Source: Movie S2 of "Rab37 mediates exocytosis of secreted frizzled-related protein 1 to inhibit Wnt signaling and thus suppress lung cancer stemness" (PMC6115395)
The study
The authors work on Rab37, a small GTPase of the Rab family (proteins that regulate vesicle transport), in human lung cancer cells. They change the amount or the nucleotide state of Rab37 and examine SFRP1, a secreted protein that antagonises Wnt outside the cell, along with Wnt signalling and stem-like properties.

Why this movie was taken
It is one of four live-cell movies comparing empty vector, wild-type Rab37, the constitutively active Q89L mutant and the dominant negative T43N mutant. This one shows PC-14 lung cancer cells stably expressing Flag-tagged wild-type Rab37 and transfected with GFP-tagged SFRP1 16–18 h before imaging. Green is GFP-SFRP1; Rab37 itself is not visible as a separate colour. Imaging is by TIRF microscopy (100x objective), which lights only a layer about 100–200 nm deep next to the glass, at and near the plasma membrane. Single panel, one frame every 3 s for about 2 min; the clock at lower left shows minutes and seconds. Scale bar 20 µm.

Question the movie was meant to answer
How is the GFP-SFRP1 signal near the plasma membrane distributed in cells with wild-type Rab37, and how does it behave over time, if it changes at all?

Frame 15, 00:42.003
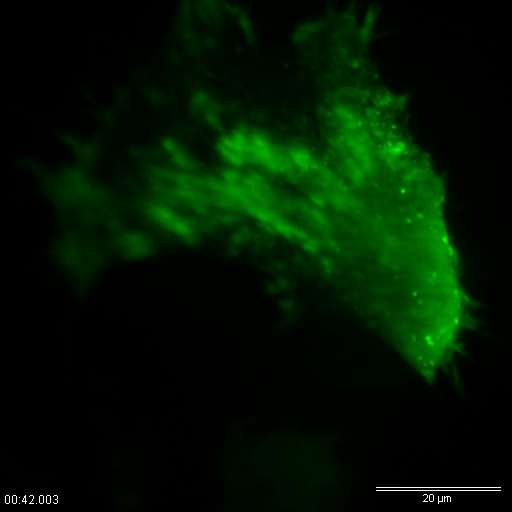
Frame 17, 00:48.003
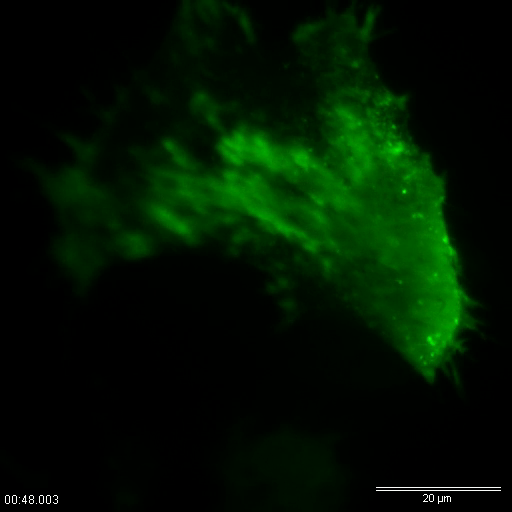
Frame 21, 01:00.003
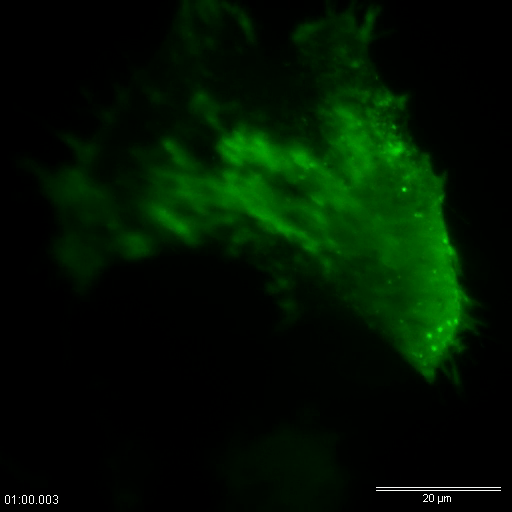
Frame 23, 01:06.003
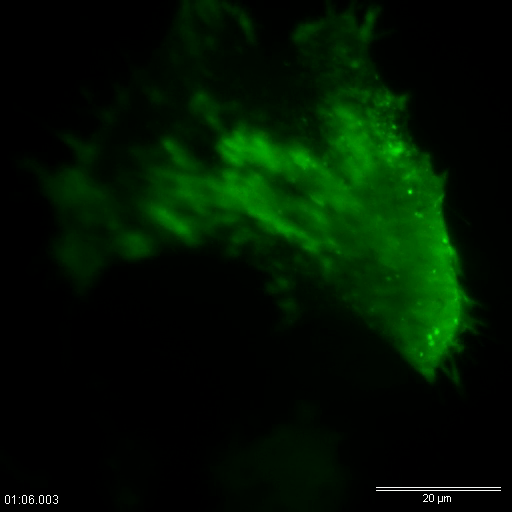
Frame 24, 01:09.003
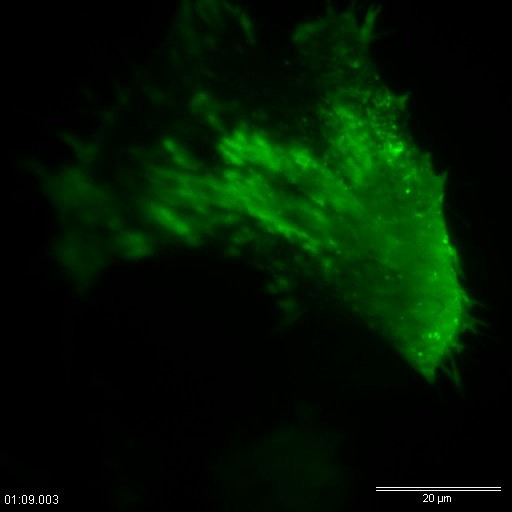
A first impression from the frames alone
Two inward runs lie along one corridor, with a halfway parking site. Seen: the inward run at 0:36-0:48 ends where two faint carriers then sit about 1.5-2 µm apart for much of 1:03-1:21. The long run at 1:36-1:57 starts within about 1-2 µm of that place and continues in roughly the same direction, away from tip and margin. Placed end to end, the two runs make a gently bent path of roughly 12 µm. The notes treat them as separate runs. Inference: carriers may share one stable track (a microtubule or bundle) with a stopping point, such as a crossing, an ER contact or an actin patch. It could even be one vesicle making a two-stage journey. The inward direction also raises the possibility that some GFP-SFRP1 puncta are endocytic or recycling carriers rather than secretory ones. Identity is uncertain because the two carriers approach each other at 0:48-1:00 and could have swapped.

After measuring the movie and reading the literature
Two vesicles share a narrow lane and stop
In one lung cancer cell, two SFRP1-carrying dots meet in the same narrow lane beneath the membrane, stop beside each other for about 20 seconds, and then one continues inward, but whether it was the dot that had arrived from the cell tip cannot be settled.

What cannot be tested comes first. No microtubule marker, faster imaging or surface label exists in these movies, so the nature of the track, the cause of the stop, and secretory or endocytic origin stay open. The whole case is 2 runs by at most 2 carriers in 1 cell.

Within that limit the observation holds. A maximum projection shows one thin, bent row of dots crossing the otherwise empty deep lobe, in odd and even frames alike, with negligible drift. The kymograph gives the sequence. A dim dot sits halfway along from frame 1. At 0:36 a brighter dot starts from the tip side and travels 4.5 µm inward in 12 s. They merge at 0:48, separate to 4.1 µm, come back, and sit about 1.7 µm apart from 1:00 to 1:21. The inner dot then travels 7.2 µm inward by 1:57; the outer one moves outward and is lost.

Is it one line? It is a corridor about 2 µm wide. On a path drawn from the two runs only, the resident lies 0.29 µm away (rms), the outer dot about 0.7 µm. Against this, the straight second run, extended backwards, misses the end of the first by 1.2-1.8 µm; a random parallel run would do as well about one time in five. The lobe edge also points the same way. I put a common track at 65%.

Is it one vesicle? Run 2 links without a gap to the inner parked dot. That dot is about twice as bright as the resident had been at the same place (669 against 362) and as its neighbour (642 against 334), which favours the runner having passed. But just after separation the two are nearly equal (458 against 398), the displacements are smaller for a bounce, the merged spot is dimmer than the expected sum, and the automatic linker chose the bounce. Passing: 60%.

Other movies: run then stop is seen in 2 of 3. The Q89L dot runs, stops and goes back, but 0.8-1.0 µm to the side. Empty vector, called steady by the authors, has a run that ends in a stop. T43N shows none comparable. The meeting repeats in 0 of 3. Nothing here is attributable to Rab37.

Fig. 3e marks only tip puncta over 15 s; neither the passages read nor Fig. S3 reports the corridor. Pausing and resuming on microtubules is established (PMC5482975; also). What is left as new is one clear example with this cargo.

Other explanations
Bounce at f17, or swap then: about 35%. For: smaller displacements and similar brightness at f18-20. Against: the resident would have to double in brightness at its own place while the runner falls from 908 to about 334. The corridor survives.
Swap at f20-21: about 5%; it needs steps of 2.7 and 2.3 µm against 1.7 and 0.6 µm.
Separate, roughly parallel tracks guided by lobe shape: about 30%. For: lobe edge heads 127 deg, run 2 129 deg; extrapolation miss 1.2-1.8 µm, about 20% by chance. Against: resident 0.29 µm rms from the held-out path, the meeting, and the gap-free link.
Stop caused by a crossing, ER contact or actin, by a chance tug-of-war pause, or by one carrier blocking the other: cannot tell.
Endocytic or recycling rather than secretory carrier: cannot tell; inward movement fits both.
Mechanical link between carriers: about 5%; mirror-like steps r=-0.56, n=12, but r=-0.03 after f21.
Noise, drift, codec: excluded.

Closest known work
Nearest: PMC5482975 (opened): endolysosomes on microtubules pass, pause, switch or reverse at intersections, then resume (pause 6.0±8.0 s). Same: run, stop, resume on a track. Differs: labelled microtubules, super-resolution, many events, other organelle. Left as new here: only the cargo and cell (GFP-SFRP1, Rab37-WT PC-14) and one meeting, n=1.
PMC7873188 (opened): synaptic vesicle precursors repeatedly pause at fixed places taken as microtubule ends, and stalled vesicles may stop moving ones. Differs: C. elegans axons, many vesicles.
PMC10662051 (opened): runs, pauses and reversals by dynein and kinesin in vitro.
PMC5752464 (opened): TIRF of Rab37 and TIMP1; passages read report no corridor or parking.
PMC12937800 (abstract only): pause-and-run in general. The SFRP1 search returned no live-track analysis other than the source paper.

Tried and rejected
Heading agreement as proof of a shared track: rejected, lobe edge runs the same way. Fit to all points as proof: circular; replaced by held-out and extrapolation tests, the second of which went against a straight track. My earlier statement that the Q89L dot returns along the same line: withdrawn, offset 0.8-1.0 µm. My earlier 75% for crossing and 85% for a common track: lowered to 60% and 65% after a check. Visible texture as the track: local direction varies 77-155 deg, inconclusive. A highway used by many carriers: only two seen. Rab37 dependence: not testable with one cell per condition, and empty vector also has runs.

